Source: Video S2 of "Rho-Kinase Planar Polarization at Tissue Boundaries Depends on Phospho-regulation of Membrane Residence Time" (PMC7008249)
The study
The authors study how Rho-kinase (Rok), an activator of myosin II, is distributed at cell membranes in the salivary gland placode, an epithelial patch that invaginates to form a gland. They compare junctions on the placode boundary with junctions inside it, using live imaging, photobleaching (FRAP) and simulations.

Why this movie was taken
It is an example of a FRAP experiment on a boundary junction. A living stage 11-12 embryo carries Rok tagged at its own gene with mNeonGreen (mNG-Rok, green); no other treatment is stated. A small circular spot of junctional signal is bleached with a 488 nm laser. Single panel, spinning disk confocal, apical region, slices covering about 2 µm in depth. The printed clock runs from 0 to 45 sec over 46 frames, about 1 s per frame; the methods give intervals of about 0.5 or 0.75 s, so exact timing is unsure. The frames at hand do not mark the bleached spot or the boundary. No scale bar.

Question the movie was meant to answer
How does mNG-Rok fluorescence at a bleached spot on a boundary junction behave over time?

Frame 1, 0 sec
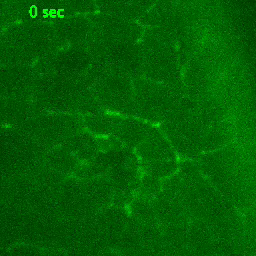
Cells of the salivary gland placode are preparing to fold inward or are already doing so, and Rok on their apical junctions helps supply the force. Rho-kinase, activated by Rho1-GTP, phosphorylates myosin II regulatory light chain, so myosin assembles and pulls on actin at adherens junctions. Known work on this tissue describes a supracellular actomyosin cable around the placode, where Rok and myosin are enriched on boundary membranes. Because mNG is on the endogenous protein, signal reports where Rok sits, not how active its kinase is.

Here Rok is far from uniform. It is concentrated along a curved chain of junctions spanning several cells, with dense patches and some strong vertices, and along a second, more broken set of junctions inside that curve. Many other junctions are faint, while a diffuse haze probably includes cytoplasmic Rok. The arc could be part of the boundary cable, but nothing marks it as such.

Bleaching asks whether this enrichment is a fixed deposit or a balance of binding and release. Bleached Rok stays dark, so returning signal must come from unbleached molecules, arriving from cytoplasm or along the membrane. A gap between patches cannot yet be called the bleached spot, since Rok is naturally patchy and I cannot tell whether this frame precedes the bleach.

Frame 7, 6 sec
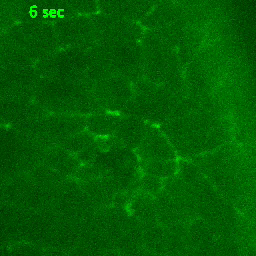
The junction has abruptly lost its fluorescent Rok along one stretch of the curved chain, between two dense patches, almost certainly because the laser destroyed the mNG there. Rok lined that stretch continuously through 5 sec; by 6 sec about 85% of its signal above background is gone, while both patches, the outward-branching vertex further along the arc and the inner junctions remain. A loss this sudden and local is hard to explain by Rok unbinding or the junction leaving focus. The first six frames are therefore pre-bleach, and the bleached arc is presumably the boundary junction.

The diffuse haze in the cells on both sides of the gap also drops at once, by several percent, while distant haze does not. Some cytoplasmic Rok near the spot was therefore probably bleached too, which would make the local supply for refilling poorer.

Rok protein probably still occupies the gap, dark but able to bind. The enriched patches held their places before the bleach, but that does not show that individual molecules stay put, since a stable patch can be maintained by rapid exchange; refilling of this gap will test that.

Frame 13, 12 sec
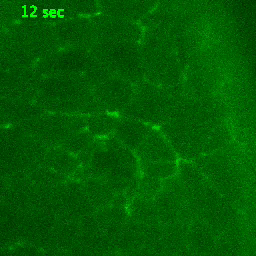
Fluorescent Rok has just begun to reappear on the bleached junction. The gap between the two dense patches stays close to background for about five seconds, then at 12 sec a faint trace rises to roughly a quarter of the lost signal. It is stronger in the half nearer the outward-branching vertex and does not yet clearly reach the other patch. The rise is larger than the frame-to-frame flicker seen before the bleach, but a single frame cannot exclude a slight focus shift.

Fluorescent Rok is probably taking membrane sites vacated by bleached molecules. The flanking patches hold their positions without obviously dimming or spreading steadily into the gap, which gives no sign of fast sliding along the membrane. Supply from the cytoplasm fits, but this faint signal cannot separate the two routes. The slow start suggests that much of the boundary Rok stays bound for longer than a few seconds.

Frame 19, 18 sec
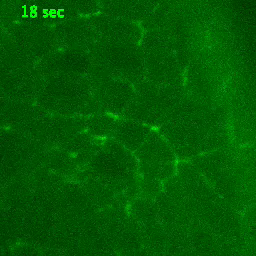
Rok on the bleached junction is refilling slowly. From 13 to 18 sec the stretch between the two dense patches keeps a weak trace, about a fifth to a quarter of the lost signal, with one dip near 15 sec. It does not climb during these seconds, but it stays above its level just after the bleach, so a small part of the Rok has already been replaced about 12 seconds after the pulse.

The likeliest reason for the slowness is that bleached Rok still occupies most of its membrane sites and leaves slowly, so few places open for fluorescent molecules. A depleted supply could add to it, because the haze in the neighbouring cells has not recovered either. The flanking patches do not spread inward, so lateral sliding still looks minor.

One unbleached junction running outward from the bright vertex becomes more continuous, and a thin one between the arc and the inner junctions stands out at 18 sec. These signals are so weak that small focus shifts could produce the change as easily as Rok recruitment.

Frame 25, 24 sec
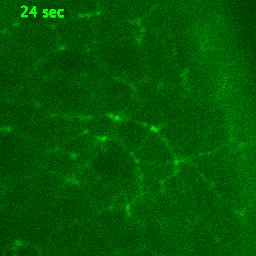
The boundary junction is exchanging its Rok slowly but steadily. Between 19 and 24 sec the trace joining the two dense patches holds without fading and edges upward, so that about 18 seconds after the bleach roughly a third of the lost signal is back. Most bleached Rok therefore probably remains bound, although a shortage of unbleached Rok arriving from the cytoplasm could also slow refilling.

The refilled Rok stays denser in the half nearer the outward-branching vertex. The two flanking patches remain bright and distinct and no front advances from either, so sliding along the membrane remains unsupported as the main route.

The inner set of junctions behaves differently: its densest stretch, which was not bleached, has lost over a third of its signal since the start. Rok may be leaving there, or that membrane may be sinking out of the thin imaged layer as the tissue moves; only a membrane marker would tell. The arc's patches do not fade in the same way over this time.

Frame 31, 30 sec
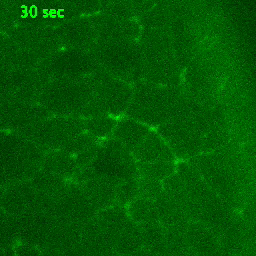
Enough Rok has returned that the bleached boundary junction is visibly joined up again. After a dip at 25 sec, a line of fluorescent Rok lengthens from 26 sec and by 30 sec, about 24 seconds after the bleach, spans the gap between the patches; about half of the lost signal is back. This continues the slower gain of the previous seconds and is consistent with bleached Rok unbinding and fluorescent Rok taking its place.

The returning Rok is densest beside the patch nearer the outward-branching vertex and thinner beside the other. Before the bleach both halves were equally rich, so more binding sites on one side is not an obvious cause. Slightly uneven bleaching, or short-range spread along the membrane from that side, remains possible.

The other patch gains clear branches from about 28 sec: a short junction linking it to the inner set and one running outward. Both patches brighten a little at the same time, so a small focus change probably exaggerates the recovery here, though the gap's rise is proportionally larger. The inner set continues to fade.

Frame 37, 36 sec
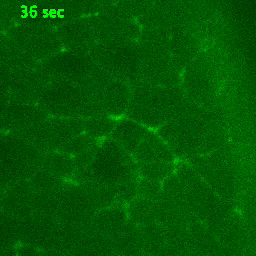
The bleached boundary junction is keeping the Rok it regained. After a brief dip at 31 sec, a continuous line joins the two dense patches from 32 to 36 sec and changes little. About 30 seconds after the bleach some 60% of the lost signal is back. The stretch is still fainter than the patches, as it was before the bleach, but it now carries about as much Rok as the unbleached thin stretch of the arc beyond the next patch. Turnover is therefore real, while the missing part suggests that some bleached Rok still occupies sites there.

Rok remains densest toward the patch nearer the vertex, but no advancing front is visible. Exchange with the cytoplasm remains plausible, with short-range spread possible.

The cross-junction from the vertex to the inner set becomes more continuous around 33 sec and then weakens, near the limit of what can be seen. The short link from the far patch to the inner set persists, as does an outward branch, so these junctions have either gained Rok or moved into focus.

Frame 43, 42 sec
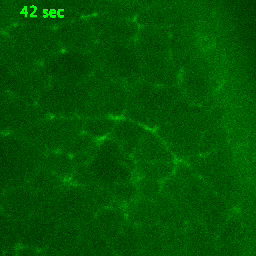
The boundary junction holds the Rok it regained and adds almost nothing more. From 36 to 42 sec a continuous line joins the two dense patches at a nearly constant level, about 60% of the way back to where it started, thicker near the patch by the outward-branching vertex. Persistence through every frame makes this genuine turnover rather than flicker. Gain has slowed to within the noise, so the remaining sites probably hold Rok that leaves more slowly, or the local supply is running low.

By 41–42 sec the densest Rok in the vertex-side patch lies nearer the gap. A smaller focus already sat on that side before the bleach; it now stands out mainly because the focus at the patch's own vertex has dimmed. This is a shift of Rok within the patch and gives little support for spread into the gap.

Both flanking patches dim slightly over these seconds, so general fading or a small focus loss is lowering the signal and the true recovery may be a little higher. The cross-junction to the inner set is clear at 37 sec and then weakens, while the inner set stays at about half its starting level.

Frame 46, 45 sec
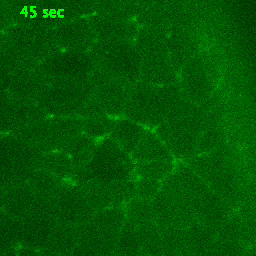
Rok turnover on the boundary junction is still incomplete when the movie ends, about 39 seconds after the bleach. The line joining the two dense patches holds its level through 45 sec, with only a dip within the flicker beside the patch farther from the outward-branching vertex. Some 60% of the lost signal has returned and it has scarcely risen since about 32 sec. Part of the Rok here clearly exchanges within tens of seconds; whether the rest is released more slowly or hardly at all cannot be told from so short a record.

The vertex-side patch now shows two foci, one at its vertex and one on the gap side, but its Rok advances no further into the gap. Cytoplasmic exchange remains the simpler, unproven explanation.

The unbleached patches end about a quarter dimmer than they began, so the final recovery is somewhat underestimated. The inner set and the junctions running outward from the vertex show no clear gain. Whether boundary Rok is retained unusually long needs matched bleaching of inner junctions.

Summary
Rho-kinase (Rok) activates myosin II at apical junctions, so where it binds helps set where placode cells pull. The mNG tag reports Rok's location, not its activity. From 0 to 5 sec, Rok lined a curved chain of junctions, presumably the placode boundary, with dense patches joined by thinner stretches. At 6 sec the laser destroyed mNG on the stretch between two dense patches and slightly dimmed the haze in the cells beside it. Bleached Rok probably stayed bound, so refilling depended on its release and replacement by fluorescent Rok.

The stretch stayed nearly empty to about 11 sec, held a weak trace from 12 sec, crept up to 24 sec, and by 30 sec was again spanned by a line. From about 32 sec the line was nearly steady to the end. It remained fainter than the flanking patches, as it had been before the bleach. The patches persisted with some dimming, while the inner set lost about half its signal. Boundary Rok therefore turns over within tens of seconds, but incompletely in the time recorded.

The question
MNG-Rok at the bleached spot drops by about 85% between 5 and 6 sec, then recovers slowly and partially. About a quarter of the lost signal is back at 12–18 sec, a third at 19–24 sec, half at 26–30 sec and about 60% at 37–45 sec.

The movie answers the question for one spot. The gain is within noise from about 32 sec, but a final plateau cannot be fixed, so slow release cannot be separated from a stably bound fraction. The clock may not match real seconds. Unbleached patches dim by about a quarter, so the recovery is probably underestimated, while a small focus change around 27–30 sec may exaggerate the rise there. In the companion movie, a bleached inner junction regains only about a quarter of its loss, most of it within some seven seconds, and then stays flat while the whole field dims. One spot of each kind cannot establish that boundary retention is special.

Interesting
First, Rok stays concentrated in patches along the arc for all 45 sec, although the stretch between them exchanges. These may be clusters of binding sites, perhaps held by actomyosin or junctional scaffolds. I am confident of the persistence, not the cause. Co-imaging myosin and E-cadherin, and bleaching whole patches, would test it.

Second, refilling is uneven: more Rok returns to the half nearer the outward-branching vertex, although both halves were equally rich before the bleach. This could mean slightly uneven bleaching or short-range spread from that side. My confidence in the asymmetry is moderate, in a cause low. Bleaching spots of different sizes would help separate diffusion from cytoplasmic exchange.

Third, the haze in the cells touching the bleached spot drops at the pulse and does not refill. The laser may have depleted a cytoplasmic pool shared by the whole cell, which would limit recovery apart from how tightly Rok is held. My confidence is low to moderate, since out-of-focus bleaching could look similar. Bleaching cytoplasm alone and watching the junction would test it.

